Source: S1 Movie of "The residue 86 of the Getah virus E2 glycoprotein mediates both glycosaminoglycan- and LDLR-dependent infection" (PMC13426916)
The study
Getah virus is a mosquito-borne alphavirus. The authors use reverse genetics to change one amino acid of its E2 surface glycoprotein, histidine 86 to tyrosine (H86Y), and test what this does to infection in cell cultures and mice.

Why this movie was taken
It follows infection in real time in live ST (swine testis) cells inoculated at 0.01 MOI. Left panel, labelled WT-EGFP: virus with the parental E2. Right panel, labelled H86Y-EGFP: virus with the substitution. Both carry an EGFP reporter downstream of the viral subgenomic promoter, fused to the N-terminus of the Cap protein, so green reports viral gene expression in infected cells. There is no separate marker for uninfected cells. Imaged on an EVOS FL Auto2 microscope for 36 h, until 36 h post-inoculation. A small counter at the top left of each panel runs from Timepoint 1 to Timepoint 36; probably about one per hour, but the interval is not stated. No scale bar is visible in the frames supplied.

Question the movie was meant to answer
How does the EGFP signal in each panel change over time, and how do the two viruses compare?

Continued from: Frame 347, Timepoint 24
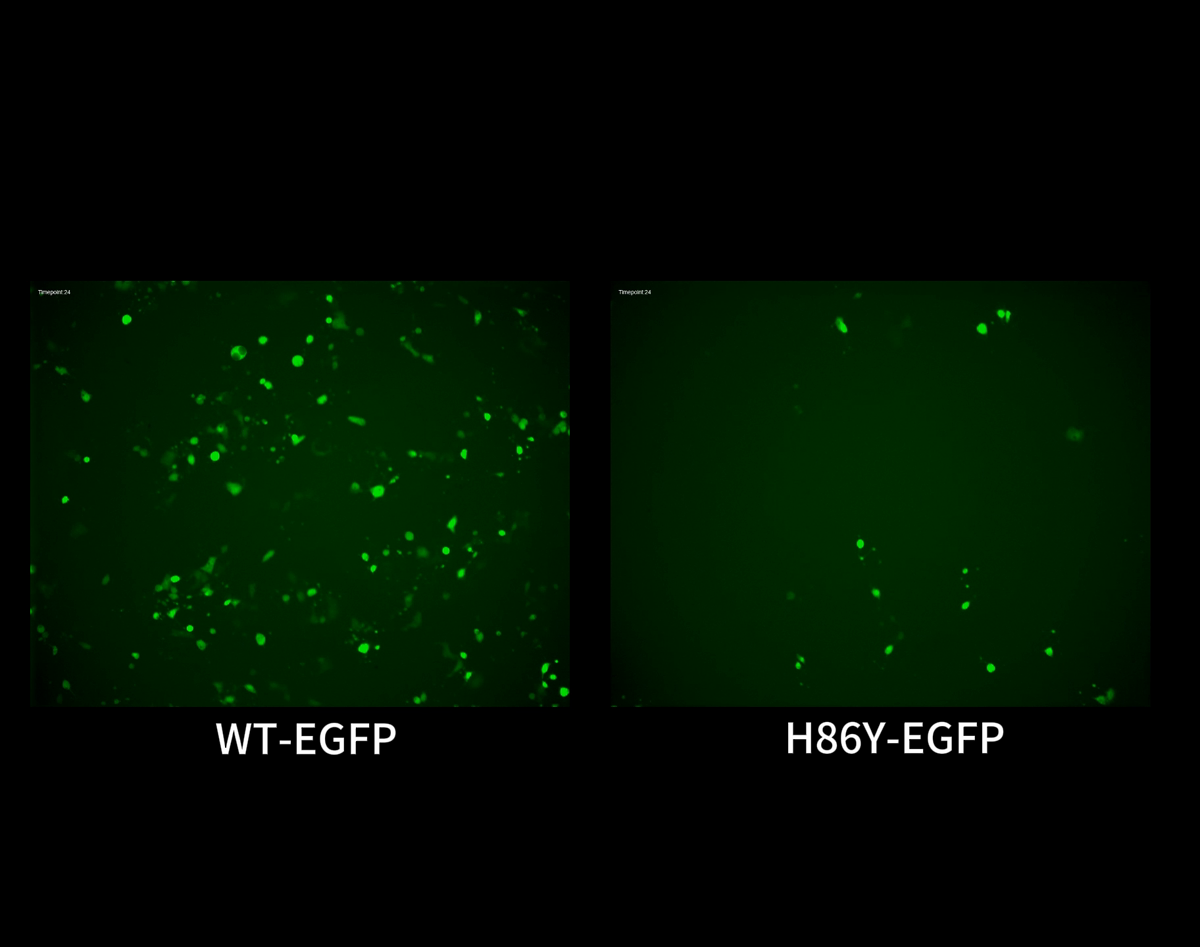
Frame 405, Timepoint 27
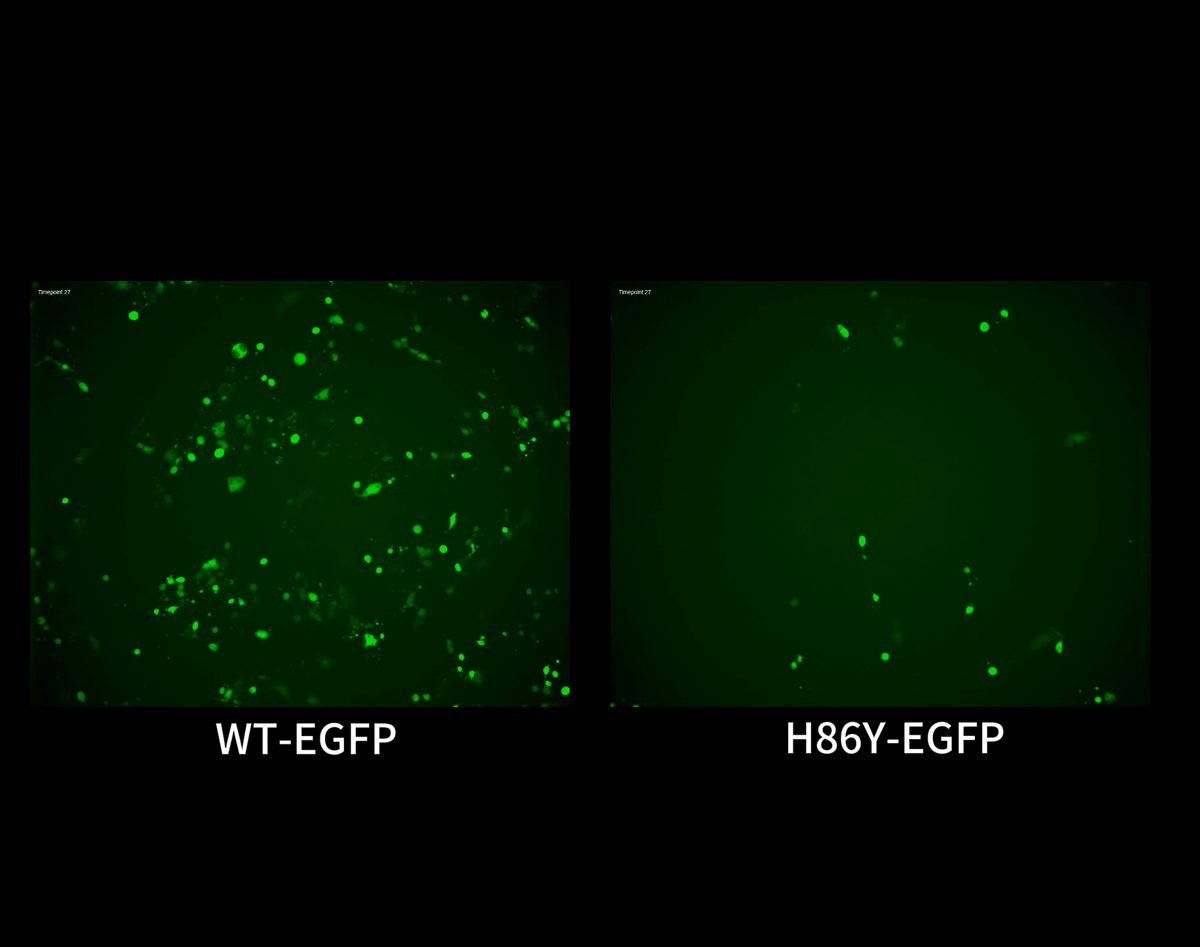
Infected cells in both populations are still changing shape in both directions, so the loss of adhesion I suggested at Timepoint 24 was not general. In WT, the mid-field cell that had contracted into a smooth, bright body re-spreads from Timepoint 25 into an elongated cell with darker spots, perhaps vacuoles, and the low bright cell puts out angular projections by 27. These cells must still be attached, with a working cytoskeleton, despite abundant Cap-EGFP. Meanwhile an upper-centre spindle and one near the lower left cluster round up by 26 and stay round, so some cells do continue toward possible cytopathic rounding. The gapped cell and large sphere still hold their signal. WT recruitment is not obvious.

H86Y now gains candidate new infections. A broad, dim cell appears by 25 beside the faint patch in its upper part, then compacts by 27 with about four times its first total signal, so it is making new Cap-EGFP, not merely contracting. A second broad signal appears beside the lower-right cell by 26 to 27, and the pair's combined signal rises by about a third in the last timepoint, which favours a newly expressing neighbour over flattening of the first cell. Both would fit local spread, though late inoculum infection remains possible. Elsewhere, the lower central cell rounds up. The wide gap in positive-cell number remains.

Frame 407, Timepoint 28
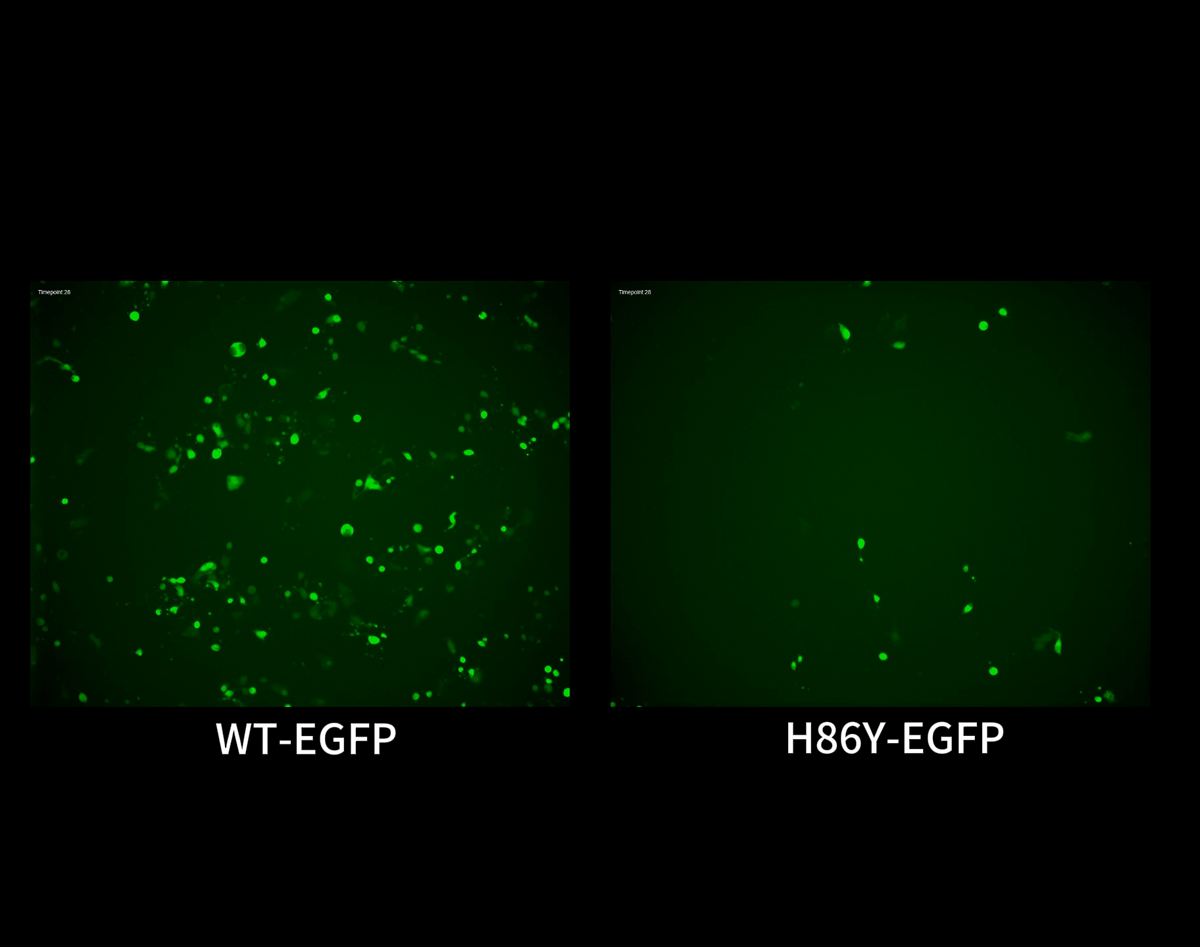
The WT population now gives better evidence of a detached infected cell. The large sphere that had rested in the upper centre since Timepoint 16 is gone at 28, and a sphere of almost the same diameter and total signal sits in mid-field, where no positive cell was visible. New Cap-EGFP could hardly build up so quickly, so it is probably the same cell, loosely held and carried by the medium. It now has a dark notch, perhaps a vacuole or a bleb that excludes Cap-EGFP. It still holds signal, so detachment need not mean rupture.

Attached WT cells remain active: the mid-field cell becomes angular with thin processes, and a round upper-centre cell grows pointed, while a broad cell nearby narrows and the low bright cell retracts its projections.

In H86Y, the recently positive upper cell brightens again. Its total signal rises by more than half without any loss of area, so it is accumulating Cap-EGFP, not simply contracting. The broad signal in the lower right persists, and a barely detectable patch shows left of centre. Slow recruitment is therefore probable, but whether it comes from local spread is unproven.

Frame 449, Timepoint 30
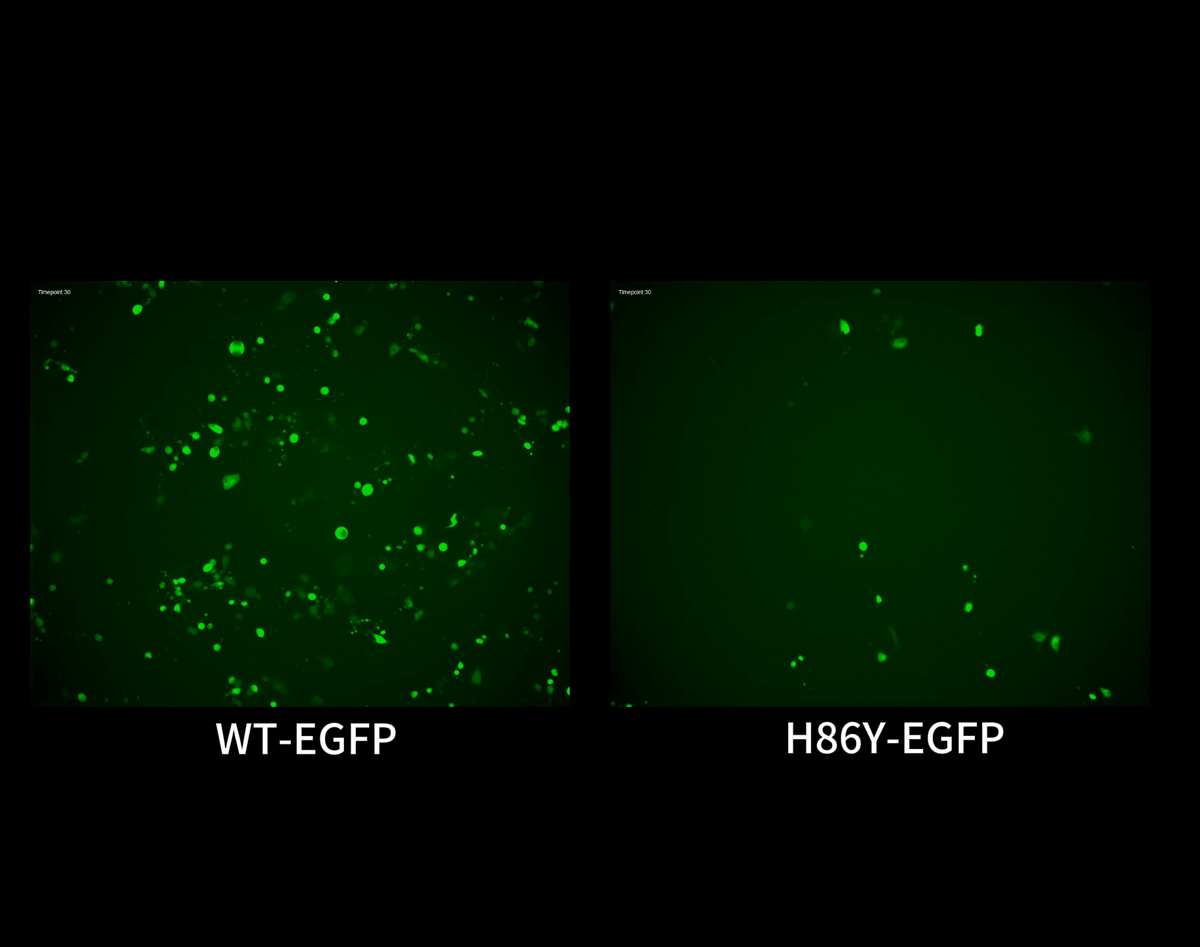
Some infected WT cells are rounding up and losing attachment, while others still grip the substrate. The mid-field cell keeps long, thin processes through Timepoint 29, then becomes a smooth, bright sphere at 30, so its adhesions and cytoskeleton gave way within about one timepoint. This cell has re-spread before, so death is not established. One of two round cells below the detached sphere vanishes at 30, and another near the left edge is already gone by 29; both probably detached. The sphere's dark notch now lies inside a bright rim, favouring a vacuole over a bleb. The low bright cell stretches and becomes pointed again.

In H86Y, the broad lower-right signal condenses into a compact body separate from its bright neighbour. That favours a second infected cell over a flattened part of the first, and so possible local spread, though division or late inoculum infection also fits. The faint patch left of centre, far from other positives, brightens in place and is now clear, so it is probably a newly expressing cell reached through the medium or infected late. One upper-right cell disappears at 30, by detachment or by moving against its now-elongated neighbour, so H86Y gains and losses roughly balance and positives remain sparse.

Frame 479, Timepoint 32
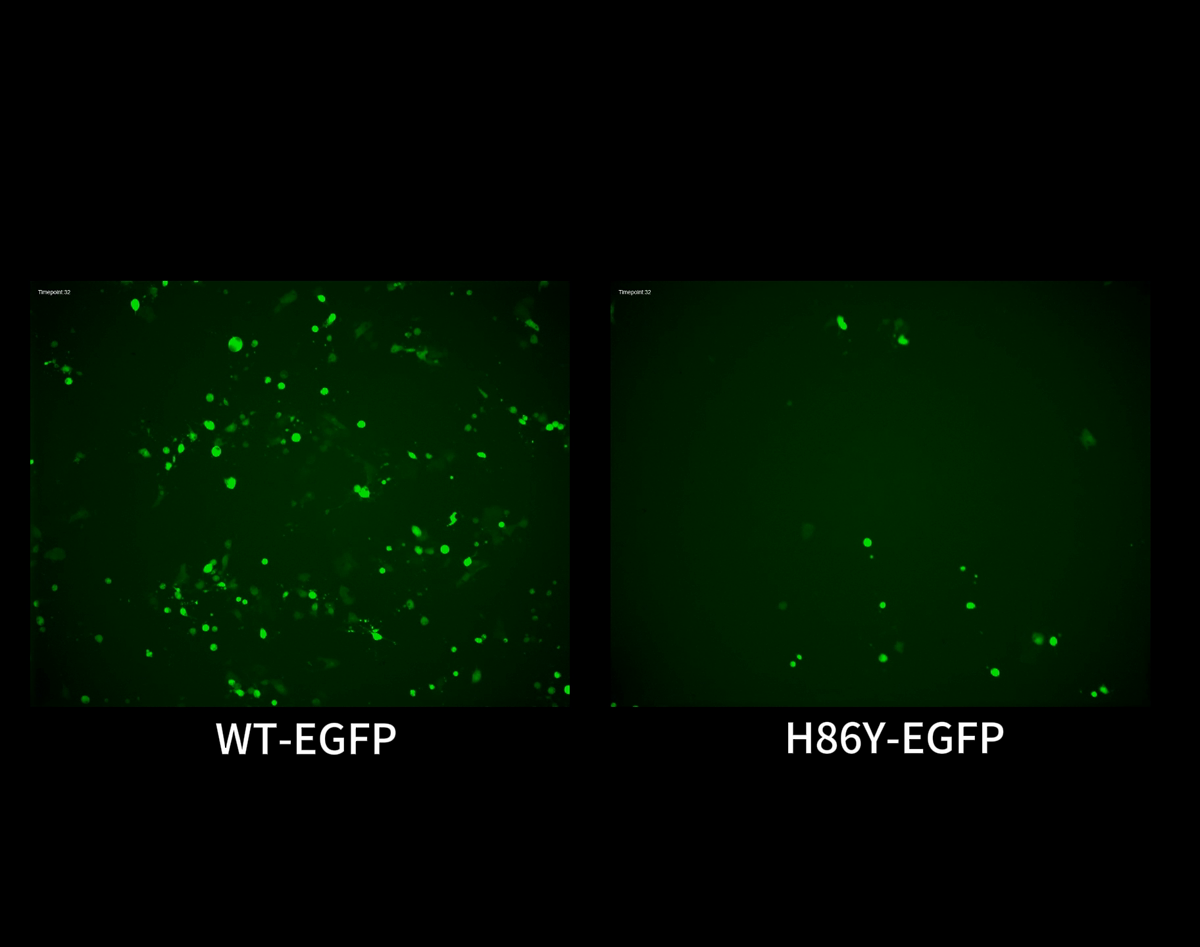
Infected cells in both populations are mostly contracting, and WT loses its most loosely held cell. The notched WT sphere stays put through Timepoint 31 but is gone at 32, with no matching sphere elsewhere in the field. It probably drifted away, although rupture and leakage of its Cap-EGFP would look the same. The broad WT cell left of centre draws into a bright, compact body by 31 and stays compact but lumpy at 32. The smooth mid-field sphere becomes lobed against its small neighbour, which could be blebbing or renewed attachment. Faint, broad signals beside it may be newly expressing or thinly spread cells.

In the gapped upper-centre cell, the two dark areas turn at 31 and look shallower at 32, as they would if a round cell rotated, yet they still hold clearly less signal than the rest. Lasting vacuoles or other internal structures therefore remain likely. The cell is also about a fifth wider than at Timepoint 20, so it is swelling rather than shrinking.

H86Y loses its bright upper-right cell by 31, probably through detachment. A diffuse upper cell condenses and an elongated lower-right one rounds up. The faint patch left of centre brightens slowly in place, so recruitment has not stopped, but infection remains sparse.

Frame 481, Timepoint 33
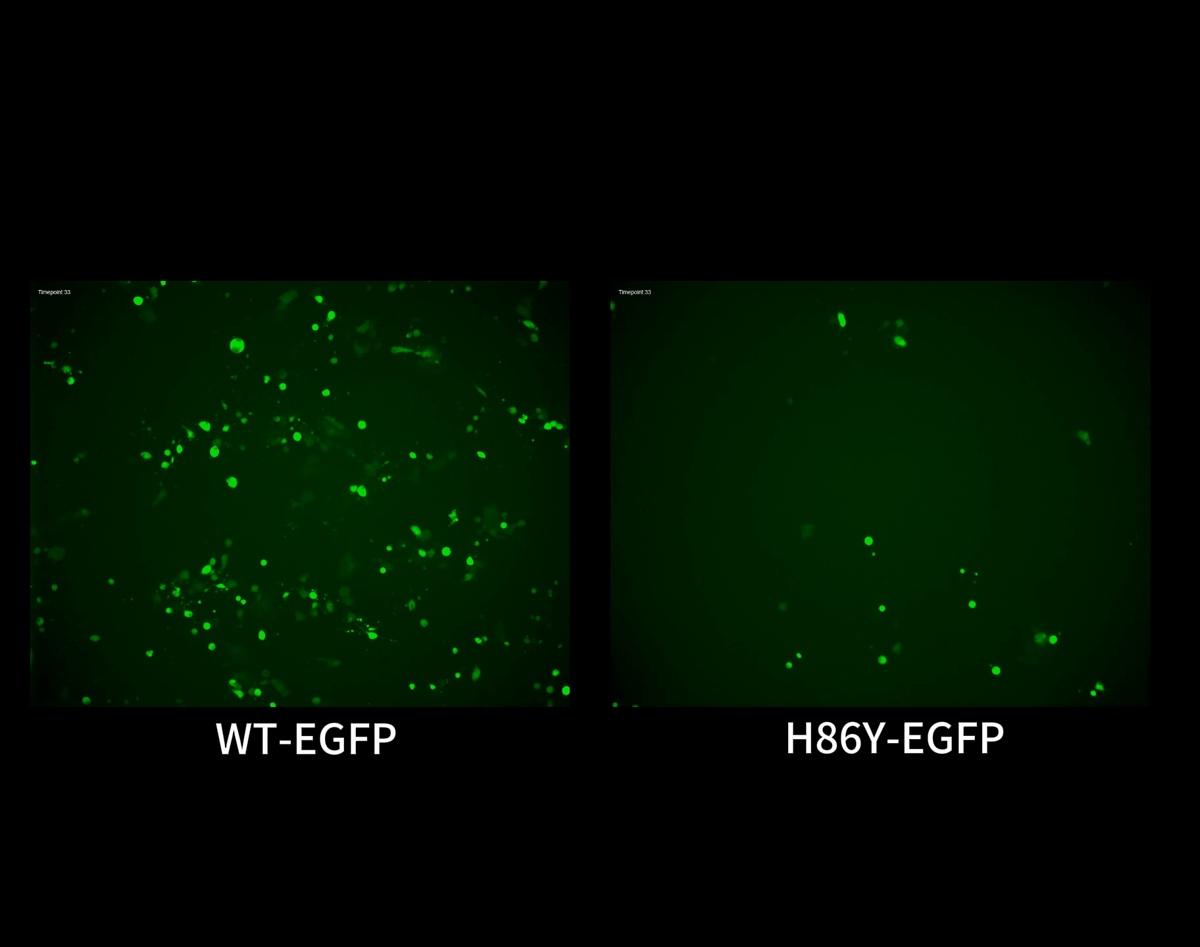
In WT, shape changes and possible slow recruitment continue together. The lobed mid-field cell smooths into an oval and its small neighbour becomes more distinct, so its lobes were not terminal fragmentation. The bright, twisted cell toward the right becomes a ragged body with small specks around it, which could be blebbing or fragmentation but also retracting processes. In the left part of the field, one dim round cell disappears, probably by detachment or leakage, while an angular cell close by contracts and brightens.

The faint, broad signals around mid-field persist and a few more emerge, including near the right-hand cluster. Thinly spread, flat cells starting to make Cap-EGFP would look like this and would suggest late spread, but older cells flattening or losing protein could too; further brightening in place would favour new infection.

H86Y shows no clear new positives or losses. Its diffuse right-hand cell draws in slightly, and infection remains confined to a few sites.

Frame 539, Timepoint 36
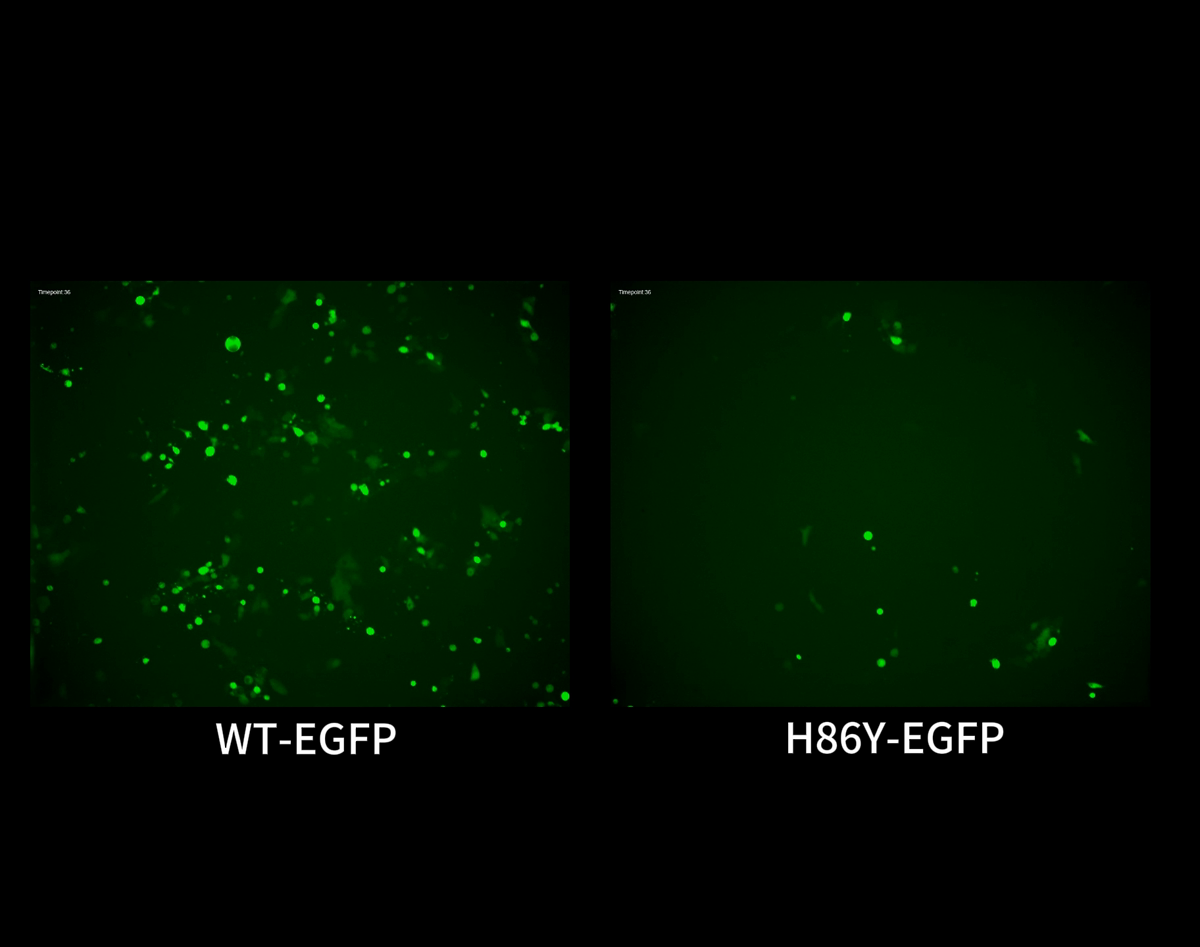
WT infection ends by losing bright, rounded cells while dim, spread ones brighten, so its positive population may be turning over. By Timepoint 34 the ragged cell toward the right, a bright round neighbour, an isolated round cell in the upper centre and a low oval cell have all gone, which fits detachment or lysis after heavy Cap-EGFP production. Faint bodies remain at three of those sites, as leaked remnants might, though dim cells lying beneath would look similar. The broad signals in mid-field and in the right-hand cluster brighten steadily in place, favouring flat cells newly expressing over leaked protein. Low in mid-field, an already positive cell spreads at 35 beside another broad one; total signal there rises by about 60% from 34 to 36, so synthesis as well as spreading is likely.

H86Y also gains faint, spread signals by 35 to 36, two at new sites. The patch left of centre keeps brightening, and total signal around the upper and lower-right cells grows by roughly a third and a half, suggesting slow, late local spread. One small lower-left cell is lost.

Many more WT than H86Y cells remain positive at the end, consistent with impaired entry or spread. Dose and field-to-field variation remain unexcluded.

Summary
Getah virus enters a cell, copies its genome and transcribes the subgenomic RNA that makes Cap-EGFP, so a bright cell has completed entry and replication. Neither population expressed at Timepoint 1. WT-infected cells appeared faintly at Timepoint 3, numbered about twenty at 5, and reached about seventy at 9. Clustering around earlier positives suggested local spread, but late inoculum infections could look similar. H86Y-infected cells first appeared at 5, reached ten to fifteen at 9, and stayed sparse.

WT recruitment continued to about Timepoint 14 to 16, when detectable bodies levelled off at roughly 170 to 190, about 140 of them cell-sized. Total WT signal still doubled between 14 and 28 as established cells accumulated Cap-EGFP, then stayed nearly level. Spread cells became compact, and from 27 to 36 about two thirds of strongly expressing cells in both populations were rounded. Some rounded cells respread, while others disappeared from about 16 onward, probably by detaching; death was not measured. Faint, spread positives emerged late, from about 25 in H86Y and 29 in WT, and many brightened in place, probably late new infections offsetting losses. Signal covered less than a tenth of the WT field at the end.

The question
The movie answers the comparison clearly for these two fields, but the cause only partly. WT signal starts earlier (Timepoint 3 versus 5), climbs steeply to about 14 to 16 in cell number and to about 28 in total signal, then levels with turnover. H86Y signal follows a similar course at a much lower level: its cell number rises to about 12 to 16, then changes little, with late gains matching losses. From Timepoint 7 on, cell-sized WT positives outnumber H86Y about five- to sevenfold, ending near 140 against 24. Because this ratio changes little, most of the gap is set within the first few timepoints. That favours fewer founding infections, through impaired entry or a lower effective dose, over a progressively widening failure to spread, although H86Y numbers are small. Signal per H86Y cell is similar to or higher than in WT, which argues against a general block in gene expression; the brightest cells in both panels reach the display limit, so finer comparison is not possible. In ST cells, loss of the receptor LDLR, which the E2-E1 spike binds, reduces Getah virus infection (PMC10799924), so a spike change could plausibly act at entry. With one field each, no marker for all cells and unverified dose, the movie cannot separate these causes.

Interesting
1. WT cell number plateaus with most of the field dark. Loss of EGFP from the reporter genome, too few susceptible cells or an antiviral response could explain this; dark areas might also lack cells. Type I interferon alone is a weaker explanation, because pre-treating ST cells with interferon-α, -ω or -λ3 did not significantly limit Getah virus, whereas interferon-γ did (PMC10337660). The plateau is fairly certain, its cause is not. Test with a nuclear stain and staining for viral protein.

2. Rounding is often reversible: the mid-field WT cell contracted by Timepoint 24, respread by 27 and rounded again at 30. Infection may weaken adhesion before death commits, though normal motility or division could contribute. I am confident of the reversals, not their cause. Test with caspase and membrane-integrity dyes, an actin marker and uninfected controls.

3. A large, round WT cell with dark gaps not only kept its signal from Timepoint 20 to the end but grew: its cross-section increased by more than half and its total signal at least doubled. The gaps lasted throughout, turning with the cell. It could be swollen and vacuolated, multinucleate or a cell cluster, and may survive infection unusually long. Its growth is well supported, its nature uncertain. A lower-left WT cell also developed a large dark area by 18 but vanished at 19, so such gaps do not predict survival. Test with confocal imaging of membrane and nuclear dyes.

